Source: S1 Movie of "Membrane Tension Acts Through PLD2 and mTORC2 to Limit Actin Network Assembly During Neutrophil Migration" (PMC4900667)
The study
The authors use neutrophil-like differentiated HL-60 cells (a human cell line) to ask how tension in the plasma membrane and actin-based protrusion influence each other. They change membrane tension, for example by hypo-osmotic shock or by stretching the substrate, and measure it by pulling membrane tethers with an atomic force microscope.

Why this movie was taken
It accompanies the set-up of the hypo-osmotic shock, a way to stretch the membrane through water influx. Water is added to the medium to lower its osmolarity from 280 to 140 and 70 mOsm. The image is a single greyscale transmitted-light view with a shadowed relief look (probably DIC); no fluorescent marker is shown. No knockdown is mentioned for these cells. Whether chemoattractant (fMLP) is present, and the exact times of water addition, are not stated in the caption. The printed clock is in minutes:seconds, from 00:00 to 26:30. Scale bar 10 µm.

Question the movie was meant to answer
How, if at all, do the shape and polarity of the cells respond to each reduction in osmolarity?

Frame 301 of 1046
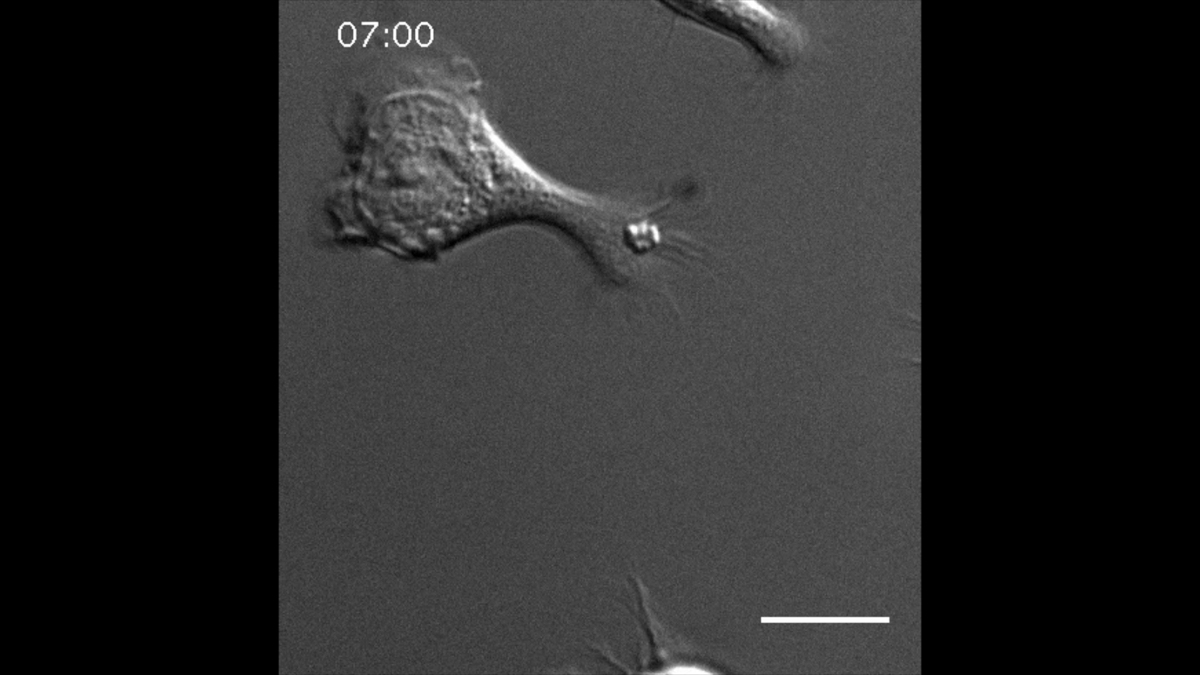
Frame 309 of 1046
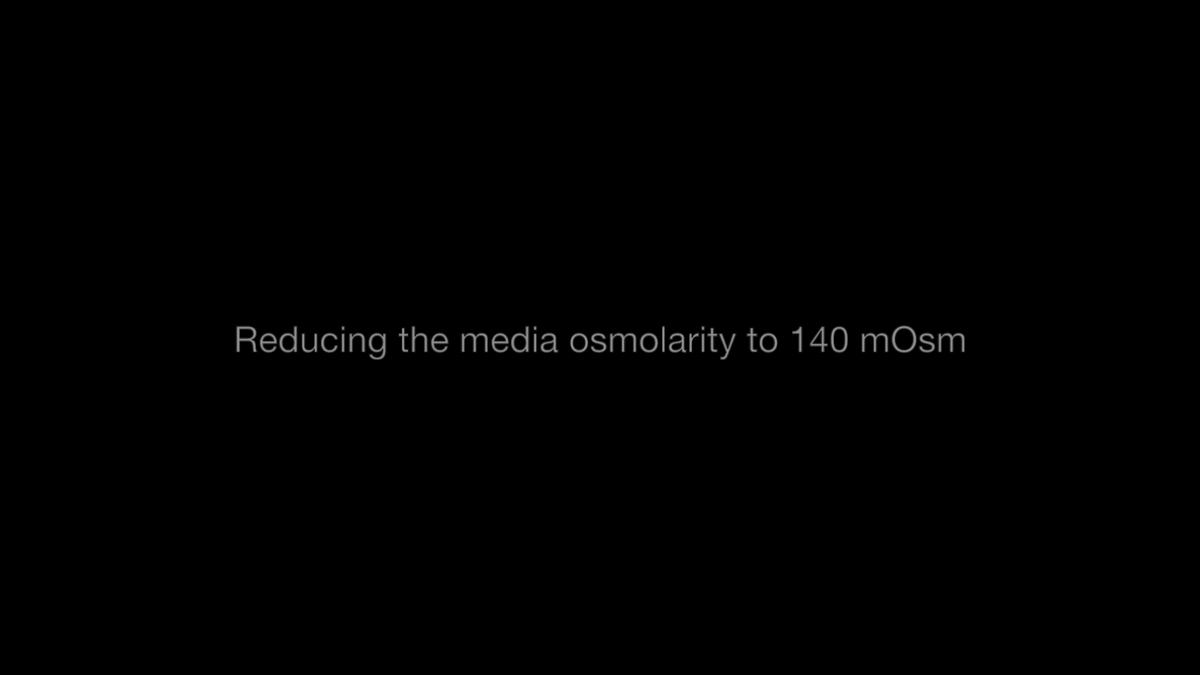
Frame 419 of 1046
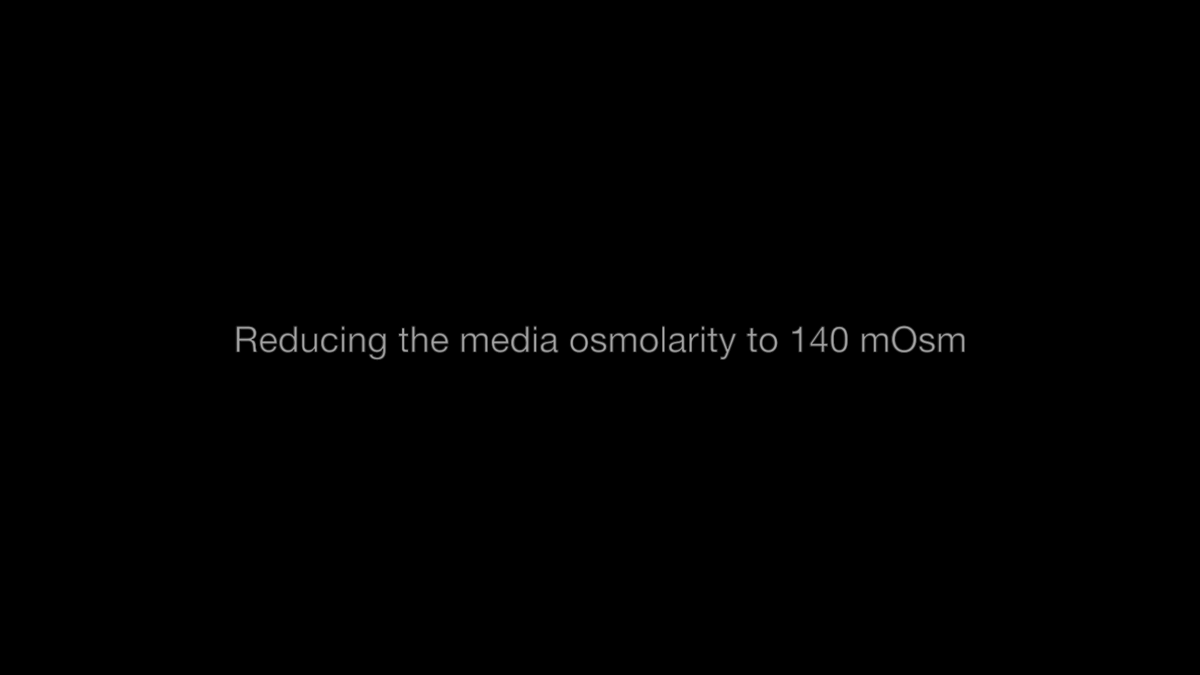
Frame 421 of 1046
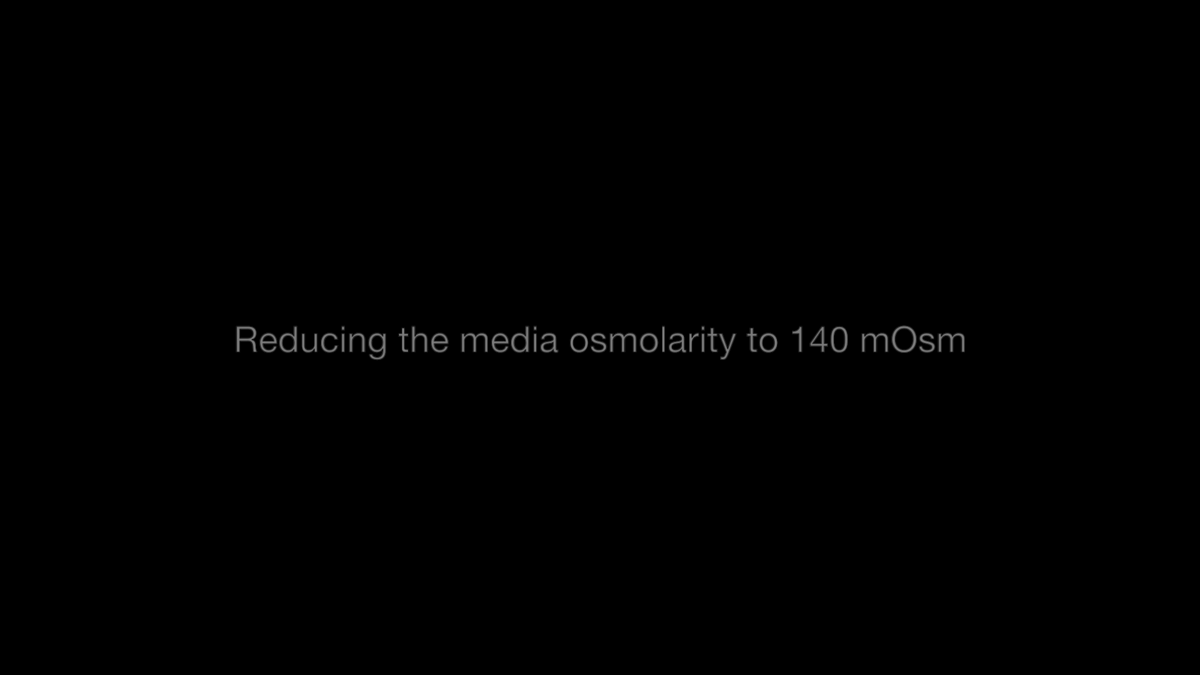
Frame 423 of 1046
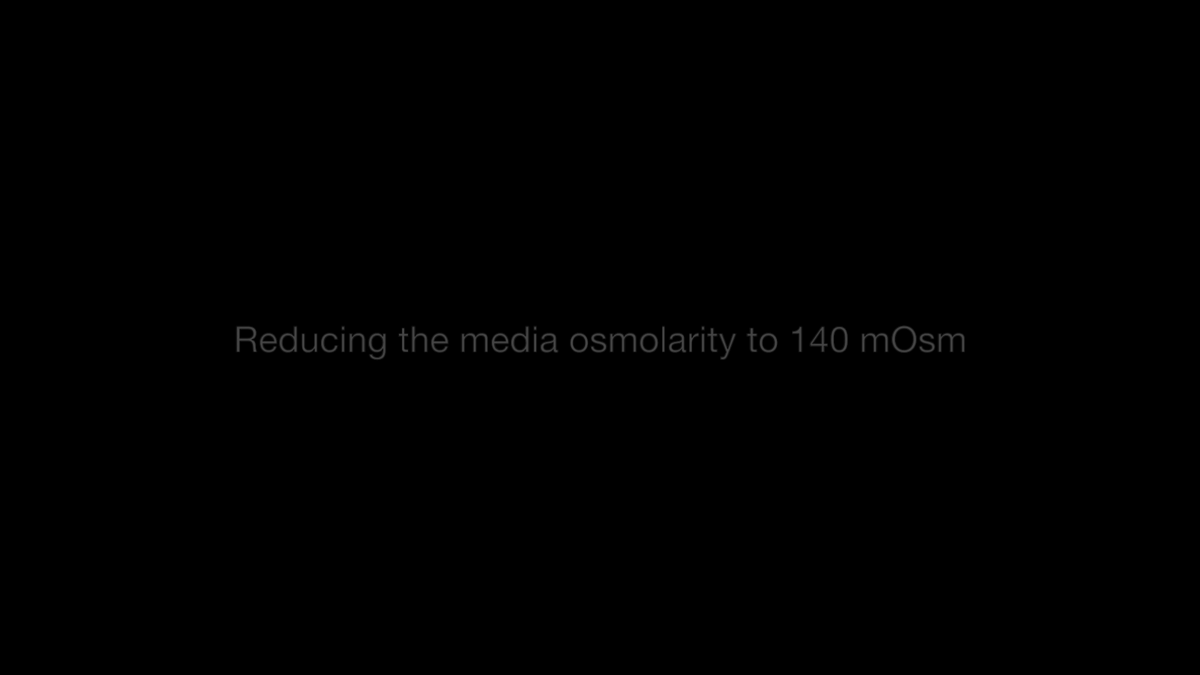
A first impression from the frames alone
A smooth oval body with one knob appears within about 10-30 s of the first dilution, and the knob disappears after the second. Seen: at 280 mOsm the central cell body is covered by ridges and no clear inner outline shows (frames 199-278). At 07:10-07:30 a sharp smooth arc and a single knob stand out (425, 436). They recur through 140 mOsm (489, 515, 593, 673, 687) and early 70 mOsm (811, 830, probably 857). The knob can no longer be picked out at 20:20 (883) or later. Inference: the body is probably the nucleus and the knob a nucleolus. The nucleus may swell and lose envelope folds at the first step, while chromatin and nucleolus may lose refractive contrast at the second. Established knowledge: nuclei swell in hypotonic medium, nuclear envelope stretch can activate cPLA2, and differentiated HL-60 nuclei are often indented or lobed, so a smooth oval is worth checking. A nuclear response could be a second mechanosensor beside the plasma membrane. Alternatives: removal of overlying surface wrinkles, or a focus change as the cell rounds.

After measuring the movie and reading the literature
One cell's probable nucleus shows clearer after dilution
In one crawling neutrophil-like cell the probable nucleus looked smoother and its nucleolus-like knob stood out more after the medium was diluted, but part of the change came before the marked dilution, the imaging changed at the same moment, and a neighbouring cell did not lose its texture.

What cannot be shown comes first. The claim needs a second cell, a nuclear label, focus stacks, a mock addition and a known time of water entry. Only one cell carries a traceable knob. The other measurable cell keeps its texture from 280 to 140 mOsm, although its nucleus may lie outside the measured patch. The rest cannot be run on this movie.

What is seen in the one cell is real. A compact knob in a smooth, outlined body becomes plain around the first dilution and travels with the cell body into early 70 mOsm. It is probably a nucleolus in the nucleus; nothing is stained.

The sudden appearance is overstated. At 280 mOsm the region already has an outline and is filled with ridges that stop at its edge. The arc, and a knob-like spot, are visible up to 40 s before the title card. Ridge texture falls from 0.297 to 0.217 before the card, is no lower in the first half minute afterwards, and reaches about 0.145 by 09:00. About half of the loss therefore precedes the card.

A lasting difference does remain: 13 of 17 frames at 140 mOsm have less texture than any of 16 at 280, and this holds when spread is compared with spread and elongated with elongated. That removes my own earlier explanation by cell shape. These are repeats from one cell with hand-placed patches. Osmotic flattening of nuclear folds, or of membrane folds above them, is the leading but unproven explanation. Background brightness jumps and a fixed speck changes at the first cut; noise and speck change again at the second. The upper cell's unchanged texture argues against optics alone, and equally against a general effect of dilution.

At 70 mOsm the knob fades gradually as the cell rounds up and granules gather over it. Leaving the focal plane would look like this. Dispersal of nucleolar proteins, known in HeLa cells, is not excluded.

Flattening of nuclear folds in dilute medium, with cPLA2 as tension sensor, is established; granulocytic HL-60 nuclei are irregular and poor in lamins. The source paper's text passages, Figs 1-5, S4-S6 and S1 Text do not show the nucleus. No mechanism linking the nucleus to loss of fronts was tested; in this cell smoothing coexisted with active fronts for minutes. What is left as new is a single unlabelled example, worth a labelled repeat and little more.

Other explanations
(a) Ordinary change in this cell over time, unrelated to water (about 25%). For: fall begins before the card; knob seen at 289. Against: low texture persists about 8 min in several shapes.
(b) Imaging change at the cut (about 20% as main cause). For: background jump and speck change at 425. Against: texture at 425-443 did not fall with the optics; the upper cell keeps its texture under the same optics; fibres stay sharp.
(c) Plasma-membrane wrinkles alone rather than nuclear folds: not separable; the upper cell is bumpy all over, but in the central cell ridges stop at the nuclear outline.
(d) Sudden osmotic unfolding within 10-30 s, as first proposed (about 10%): a check speaks against it; the knob response rise 425-429 and ring texture speak for a small quick part.
(e) For the late loss: nucleolar dispersal or lower refractive contrast (about 30%). HeLa nucleolar proteins disperse at 220 mOsm; here it coincides with rounding.
(f) Body is not the nucleus (about 15%).
(g) Nuclear cPLA2 as cause of front loss: untested. In this one cell the smooth state coexists with active fronts for minutes, so smoothing alone was not sufficient.

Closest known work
NEAREST, opened: PMC12716060, review: osmotic swelling raises nuclear envelope tension, large folds and undulations flatten first as a reservoir, and hypotonic shock recruits cPLA2 to the inner nuclear membrane. Same: hypotonic flattening of nuclear folds. Left as new: at most one unlabelled example in a migrating differentiated HL-60 cell at 140 mOsm.
Also opened: PMC12785203, immune-cell nuclei, wrinkles unfold and cPLA2 acts under confinement, not osmotic. PMC516025, granulocytic HL-60 nuclei low in lamins A/C and B1 and lobulated; retinoic acid, no osmotic test. PMC9813255, nucleolin and fibrillarin disperse in HeLa at 220 mOsm; fluorescence. PMC6679011, HeLa nucleolus refractive index 1.363 against 1.349 nucleoplasm, no specific shape change in mild hypotonicity. PMC11219036, neutrophil swelling aids migration; passages found give no nuclear response.
Searches gave no open paper with this in HL-60 cells; the search covers titles and abstracts only.

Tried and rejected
My first explanation, fading because the cell spreads: rejected by matched-shape texture. My first figure, two thirds of the fall before the card (single patches): reduced to about half with jittered patches. Automatic knob peak: often picks cell edges. Jittered patches also catch edges in 439-443 and 593 (0.28-0.30) and were kept in the means. Tail-fibre power as focus test: confounded. Nuclear area: outline too incomplete to segment. Lower cell: too cropped.

